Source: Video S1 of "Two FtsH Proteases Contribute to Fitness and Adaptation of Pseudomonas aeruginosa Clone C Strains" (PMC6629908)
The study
The authors work with Pseudomonas aeruginosa clone C strain SG17M, a river-water isolate that carries two genes for the membrane-bound protease FtsH, ftsH1 on the core genome and ftsH2 on a genomic island. They delete one or both genes and compare growth, motility, biofilms, antibiotic tolerance and secreted products.

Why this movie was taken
It is part of the description of biofilms grown under continuous flow in a microfluidic chamber and imaged live by confocal laser scanning microscopy. Bacteria carry chromosomal GFP (green). The paper stained dead cells with propidium iodide, but no such signal is described for this movie. One square image panel lies on a grey background; a coloured bar at lower right is cut off. The file has no descriptive caption: from the text order it is probably wild type, though the ftsH2 mutant is possible, and probably a 21 °C biofilm (about 7 days old). Frame interval and scale are not given.

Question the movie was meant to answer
How are the bacteria arranged in this part of the biofilm, and what, if anything, do they do over time?

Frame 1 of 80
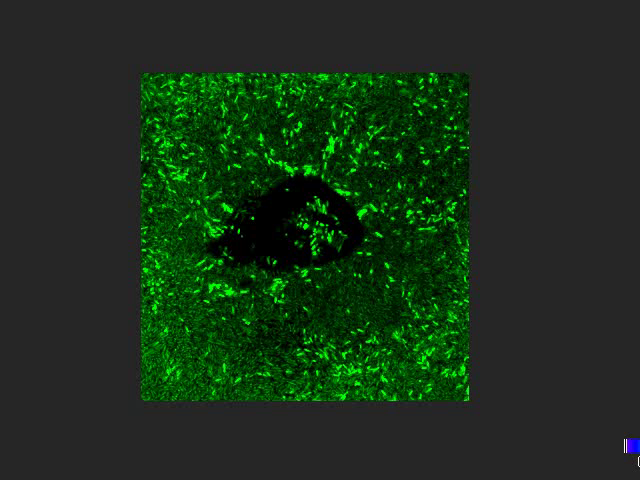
The biofilm is a dense community of rod-shaped P. aeruginosa bound together by self-made matrix (polysaccharides, protein, extracellular DNA) and fed by flowing medium. Its cells switch between sessile life, favoured by high cyclic-di-GMP, and swimming with a polar flagellum or twitching with type IV pili. In other P. aeruginosa biofilms, mature colonies hollow out as cells lyse or become motile and disperse. FtsH, a membrane protease that removes damaged and regulatory proteins, could influence this balance; the study compares strains with and without its two copies, and this movie asks whether cells here stay put or move.

At this moment the bacteria form a nearly confluent layer of tightly packed rods, interrupted by a sharply bounded cavity almost free of GFP. Inside it lies a loose cluster of separate, bright rods, some roughly side by side, so the space is not simply empty. It could be a dispersal void, a fluid channel or a patch lost to flow; one optical section cannot tell which, or whether those rods are swimming or attached. Scattered bright cells stand out among dim neighbours, several along the cavity rim. Since all carry chromosomal GFP, they probably differ in expression, oxygen-dependent GFP maturation or depth; dimness alone does not mean death.

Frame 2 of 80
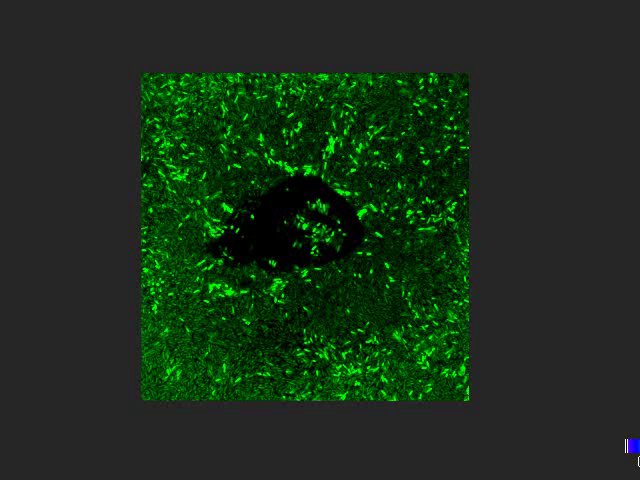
Two populations now separate by mobility: the bacteria in the packed layer stay fixed, while many of those inside the cavity shift. Around the cavity, the same bright rods keep their positions and angles, as expected of cells held by matrix and close neighbours, and the rim neither opens nor closes. Within the cavity much of the cluster is still recognisable: the parallel rods along its upper edge and a bright clump beside its middle hold their places, while other rods turn or move, typically by less than a cell length, and the file along the lower side loosens. A few rods near the cavity's lower wall turn too. Because the surrounding wall is unchanged, a focus shift is an unlikely cause.

The cavity therefore probably holds fluid or loose matrix in which cells are free to move, but not all equally. Flagellar activity is one possibility, but Brownian jostling or flow tugging on loosely tethered cells would also reorder them, and with no known frame interval, two frames cannot give a speed. No cell is seen leaving the wall or the cavity, so dispersal is not shown.

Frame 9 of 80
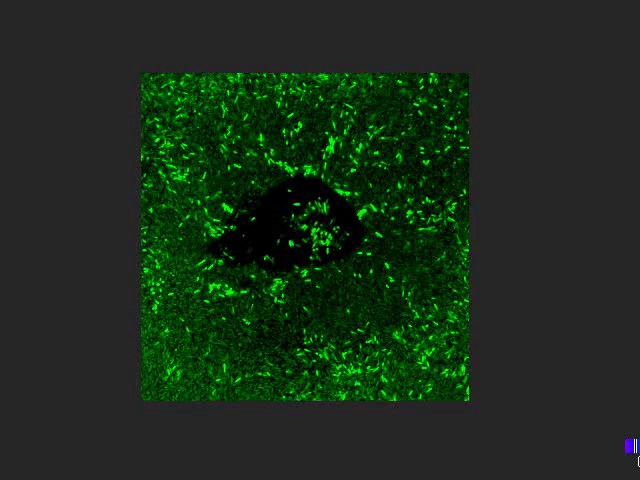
The bacteria in the cavity keep shifting without dispersing. From one frame to the next many rods can still be recognised, having turned or moved a little, while others drop out of the optical section; over several frames the middle and the side facing the narrower end are largely rearranged. The group stays on the same side of the cavity, separated from most of the wall by a nearly cell-free margin, and a row of roughly parallel rods keeps its place along the upper edge. The packed layer and cavity rim stay fixed.

This refines the earlier reading: the cells are mobile but not free to roam. Steady flow should sweep loose cells one way, and unrestrained swimmers should spread through the whole space, but neither is seen. Probably a thin matrix, perhaps extracellular DNA or polysaccharide, tethers them loosely, or the group is a cross-section of a looser colony extending above or below. In other P. aeruginosa colonies, swimming cells fill a cavity poor in Psl polysaccharide and rich in extracellular DNA, inside an immobile wall (PMC2654510), which resembles this layout. A few rods near the lower wall and in the narrower end pivot within their own small patches, and one or two linger in the margin. Flagellar activity could drive the motion, but jostling by fluid remains possible.

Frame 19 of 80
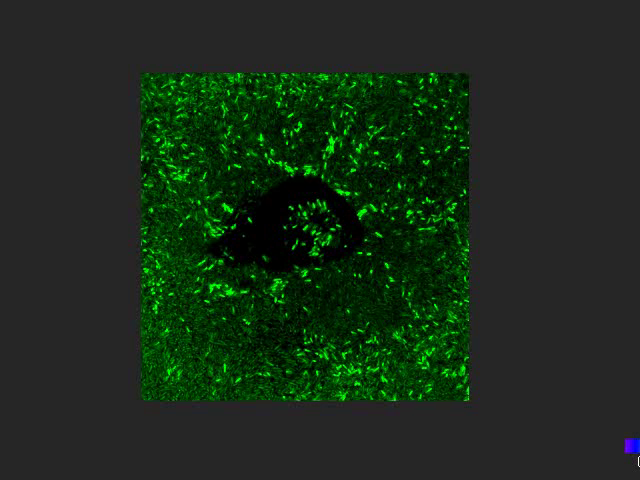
The cavity's bacteria keep moving within a confined group, and some seem more constrained than others. In the middle and on the side facing the narrower end, rods turn and regroup; the lower clump stays dense, with a short file below it. Along the upper edge, the row of roughly parallel rods stays in nearly the same place and at nearly the same angle throughout, although individual cells cannot be matched with certainty. Those rods are probably held by matrix or neighbours while others pivot or swim. Late in the interval, rods curve around a cell-poor patch just beneath this row.

A few separate cells are also mobile but local. A rod in the narrower end turns repeatedly while staying within about its own length, and it is still there now. Near the lower wall, a set of up to three rods pivots in one spot and thins to a faint remnant by now. They may have swum off or tilted out of focus; this is too small a loss to count as dispersal. The surrounding packed layer and cavity rim remain fixed, so the void is not visibly expanding by shedding wall cells.

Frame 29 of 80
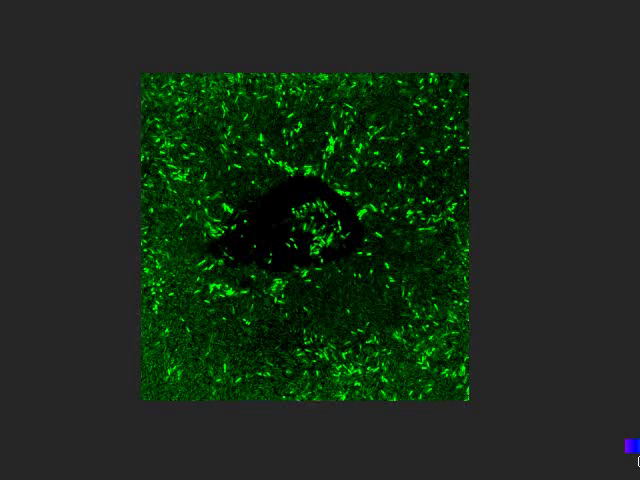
The cavity bacteria keep rearranging within the same confined group, with no net drift or visible dispersal. The rods keep bordering the cell-poor patch beneath the upper row, so the loose ring around it lasts through the interval, while a second gap empties between the main clump and a few rods on the lower side facing the narrower end. Those outlying rods turn and shift but do not leave. This is probably local turning and exchange of cells with planes above or below, since the group as a whole neither spreads nor travels downstream.

The upper row holds its position. Late in the interval several of its rods tilt or shorten in profile, then stand more steeply again. Tilting at a fixed place favours some anchoring, probably by matrix, over free swimming.

Near the lower wall one to three rods continue to pivot in their patch, and in the narrower end the earlier rod turns and a second one comes into the section and lingers. Such cells look tethered or trapped locally more than passing through. The packed layer and rim remain fixed, and these cells are not seen leaving the wall.

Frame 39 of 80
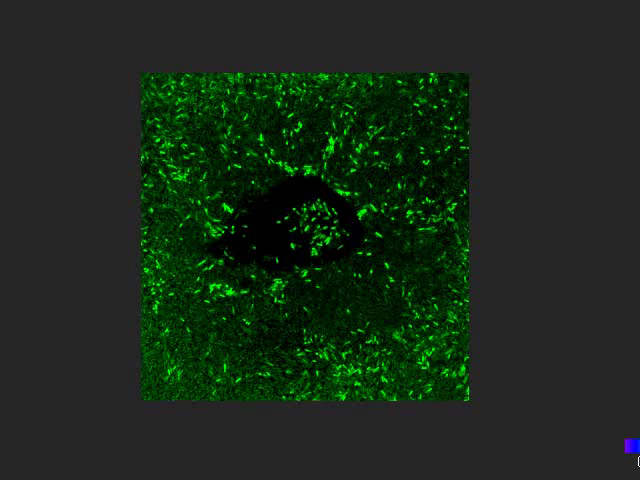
The cavity bacteria go on exchanging places inside the same bounded group, and part of their order proves temporary. For most of the interval the rods still surround the cell-poor patch beneath the upper row; only in the last few frames do rods enter it, so that by now they are spread more evenly at mixed angles, many with short profiles, as expected if they tilt out of the optical section. The upper row looks less crisp because several of its rods shorten too, but it keeps its place and overall slant, so anchoring there remains plausible.

Something therefore confines the group while holding some parts more firmly than others, probably a soft matrix or a looser colony continuing above or below. On the side facing the narrower end, a compact cell or pair turns in place, and one or two rods reach into the margin. Turning without net drift fits flagellar activity in a confined space, but fluid jostling is not excluded. The rods near the lower wall dim briefly, return and go on pivoting in the same patch, which suggests that they tilt or dip out of the section without departing. The packed layer and rim stay fixed, with no sign of dispersal from the wall.

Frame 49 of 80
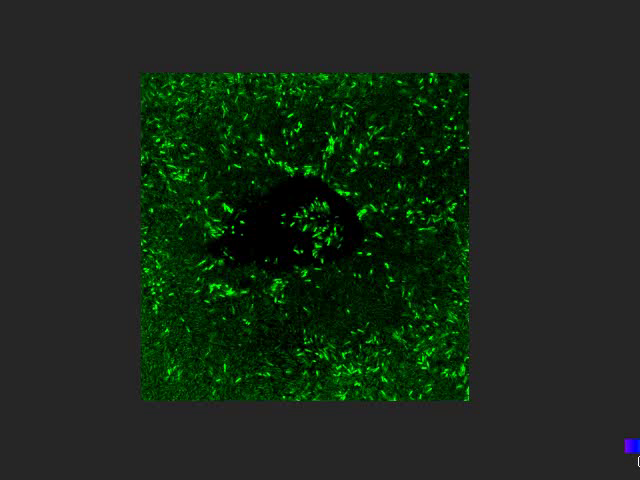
The cavity bacteria continue to trade places within the same bounded group, and the parallel rods along its upper edge show long, steep profiles again. The patch beneath that row, which rods had just entered, stays partly occupied, while the gap toward the lower side facing the narrower end remains empty, with a few rods turning on its far side. By the end, closely spaced, similarly angled rods line the upper edge, and short profiles, probably tilted cells, extend toward the cavity's narrower end.

The row kept its place while its profiles shortened and lengthened, so a local influence there is likely. Crowding of rods side by side, or a matrix strand that holds or aligns whichever cells are present, could explain it. Chance regrouping is less likely but not excluded.

Near the lower wall, a few rods keep changing angle within their patch. In the narrower end, the turning rod fades from the section for several frames and a rod then reappears at the same place, as a tethered cell tilting in and out would. No sustained stream leaves the group. The packed layer and rim stay fixed, so this remains local motion rather than visible dispersal, and its driver, flagella or fluid, is still unresolved.

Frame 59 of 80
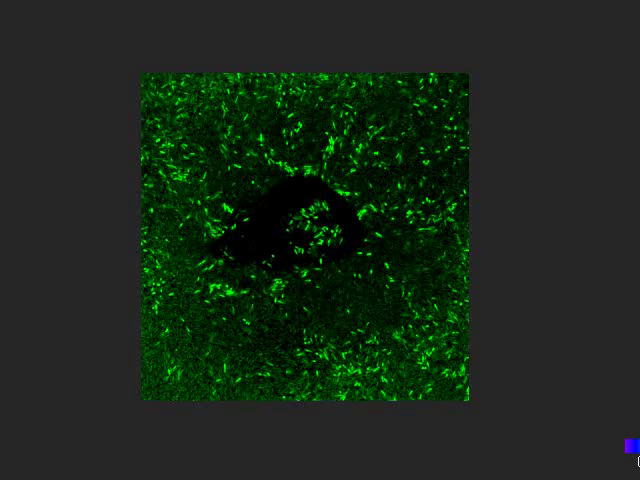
The cavity bacteria keep turning and changing places inside the same bounded group, whose overall extent does not change. The short profiles that reached farthest toward the narrower end leave this section, and the group draws in there only for a few frames. In the lower part, rods first crowd together and then spread along the lower edge toward the narrower end. By now they close off the gap that had been open on that side, so the group curves around a cell-poor patch, with a small set of similarly angled rods still standing along its upper edge.

This patch is not the earlier one beneath the upper row, which rods partly occupy for most of this interval. Cell-poor gaps therefore open and close at different places in the group, which argues against progressive hollowing from one centre, though cells moving out of one thin section could have the same effect.

One rod below the group, close to the lower wall, stays upright in the same spot, and the few rods beside it along that wall shift without forming an outgoing stream. The packed layer and rim remain fixed, so these cells show sustained local mobility, with neither its driver nor any dispersal established.

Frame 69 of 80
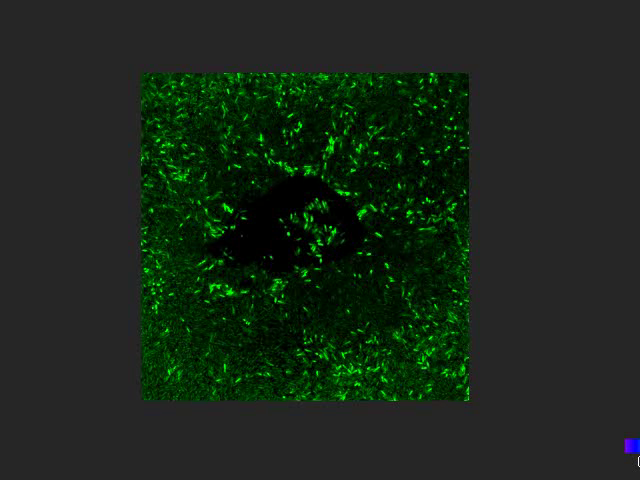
The cavity bacteria keep exchanging places within the same bounded group, passing from the closed curve into a more slanting band. The rods along the lower edge thin out, so the patch they enclosed opens to the cavity again. Meanwhile the space beneath the upper row empties, with brief intrusions, and now separates that row from the clump on the side away from the narrower end. By now similarly angled rods still line the upper edge, and a few reach back toward the narrower end.

One gap has opened as another lost its border, which supports reading these as temporary arrangements and not as hollowing. The upper row's persistence while cells below it rearrange suggests that soft matrix or crowding holds or aligns cells there. The upright rod below the group also stays in place, so some cells seem anchored at one point while others turn freely. A few single rods shift near the lower wall, but the packed layer and rim hold still and no stream leaves. Flagella or fluid could still drive the motion.

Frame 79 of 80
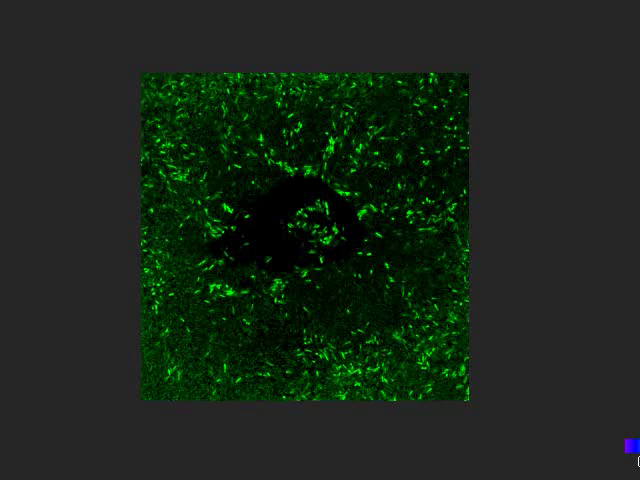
The cavity bacteria are still turning and changing places inside the same bounded group at the end of the movie, while the packed community around them stays fixed. The slanting band opens into an arc and ends as a compact loop around the narrow cell-poor space beneath the upper row. That row keeps its place, though its rods vary in spacing and angle. Most rods that trailed toward the lower wall are gone from this section by now, but the upright one there remains, and no stream leaves.

Neighbouring frames share many recognisable rods, so the arrangement changes step by step: on the side facing the narrower end it is almost fully renewed within five to ten frames, whereas the upper row keeps part of its pattern for most of the movie. GFP in the group has faded about as much as in the fixed layer, roughly a third, so this is probably photobleaching and not loss of cells.

The movie therefore shows two states side by side: immobile cells, probably locked in matrix, and a confined mobile group with some anchored members. Flagellar activity within a soft matrix or sheltered pocket is a plausible driver, and swimming cells in such cavities accompany dispersal in other P. aeruginosa biofilms (PMC2654510). However, fluid jostling is not excluded, and neither cavity growth nor dispersal was seen.

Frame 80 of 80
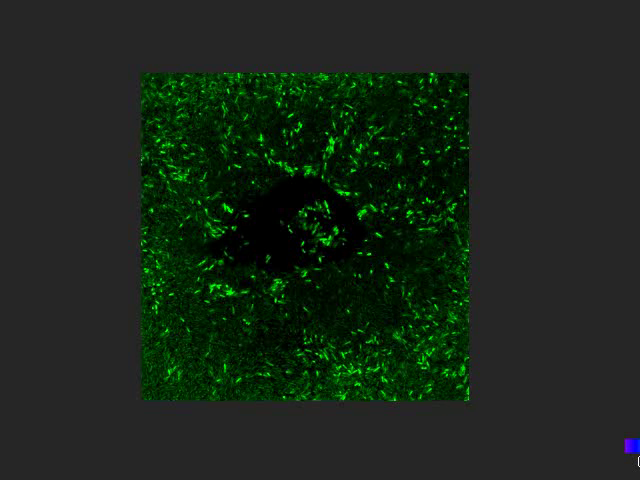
The cavity bacteria reshuffle once more in this last step, and the compact loop seen one frame earlier has already loosened. Rods in its middle have changed angle and place, and a few now lie along the group's lower-left side, where there were almost none. Cells that had gone from there were therefore probably replaced from neighbouring planes or from within the group, so their earlier disappearance need not mean they left. Two or three steep, parallel rods stay at the upper right edge, and the dense clump on the right largely holds its place, so not every cell turns over at each step.

A pair of rods near the lower wall and some in the narrower end also stay put, suggesting that these are attached, at least for now. The packed layer and rim are unchanged. The movie ends with confined local motion inside a stable biofilm: no dispersal is visible, and whether flagella or fluid drive the motion remains open.

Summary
P. aeruginosa in this biofilm exists in two mechanical states side by side. Most rods are packed into a nearly confluent layer, where matrix and close neighbours probably lock them in place: the same bright cells keep their positions and angles from frame 1 to frame 80. A sharply bounded cavity interrupts this layer and holds a loose group of rods that turn, shift and leave or enter the optical section from frame 2 onward. Many rods are recognisable from one frame to the next, and the changes add up over several frames. Mobility is uneven. The side facing the cavity's narrower end is almost fully renewed within five to ten frames, while a row of parallel rods along the upper edge keeps its place and angle throughout. A few rods near the lower wall and in the narrower end pivot within their own small patches. Cell-poor gaps open and close at different places: beneath the upper row (frames 19–36 and, with interruptions, from 62) and toward the narrower end (frame 59). They are passing configurations, not stages of development. The group neither spreads through the cavity nor drifts downstream, the cavity does not enlarge, and no wall cells are seen leaving. GFP fades by about a third in both populations, probably from bleaching. Elapsed time is unknown.

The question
The movie answers this partly. The arrangement is clear in frame 1: densely packed rods surround a cavity containing a separate, looser group. The difference in mobility is also clear: frames 1, 19, 39, 69 and 80 show a fixed layer and rim around changing cavity cells, and the adjacent frames 1–2 and 79–80 show that movement occurs within one frame step. The study's other movie shows the same arrangement in two larger cavities, where the wall is still and the cells inside move and keep less of a lasting pattern, so this is not a single odd spot.

The movie does not establish why the cavity cells move. Swimming is plausible, because in other P. aeruginosa colonies swimming cells occupy a cavity poor in Psl polysaccharide inside an immobile wall before and during dispersal (PMC2654510). Brownian motion or flow acting on loosely held cells remains possible without a frame interval, trajectories or a non-motile control. The movie also does not show how the cavity formed, whether dispersal follows, or any role for FtsH.

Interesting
1. The mobile group keeps its territory despite open space beside it. A soft matrix, sheltered flow or an out-of-plane colony could confine it. I am confident of the confinement in this section, not of its cause. Fast z-stacks, tracer beads, matrix stains and DNase would help; stopping flow and comparing flagellar-motor and pilus mutants would test the driver.

2. Parallel rods hold the group's upper edge through the whole movie, changing in profile but not in place, while the opposite, open side turns over. A few isolated rods also turn at fixed spots. Some cells may be tethered at one point, or a matrix strand or crowding may align whichever cells are present. I am confident that the row persists, less so that the same cells remain. Single-cell tracking with matrix staining would test it.

3. Cavity cells are mostly bright, while the packed layer mixes bright and dim rods. Better oxygen supply or higher metabolic activity could raise GFP in mobile cells, but less crowding or different depth might explain it. Confidence is low. A second, oxygen-independent fluorophore, a growth-rate reporter and z-stacks would separate these.

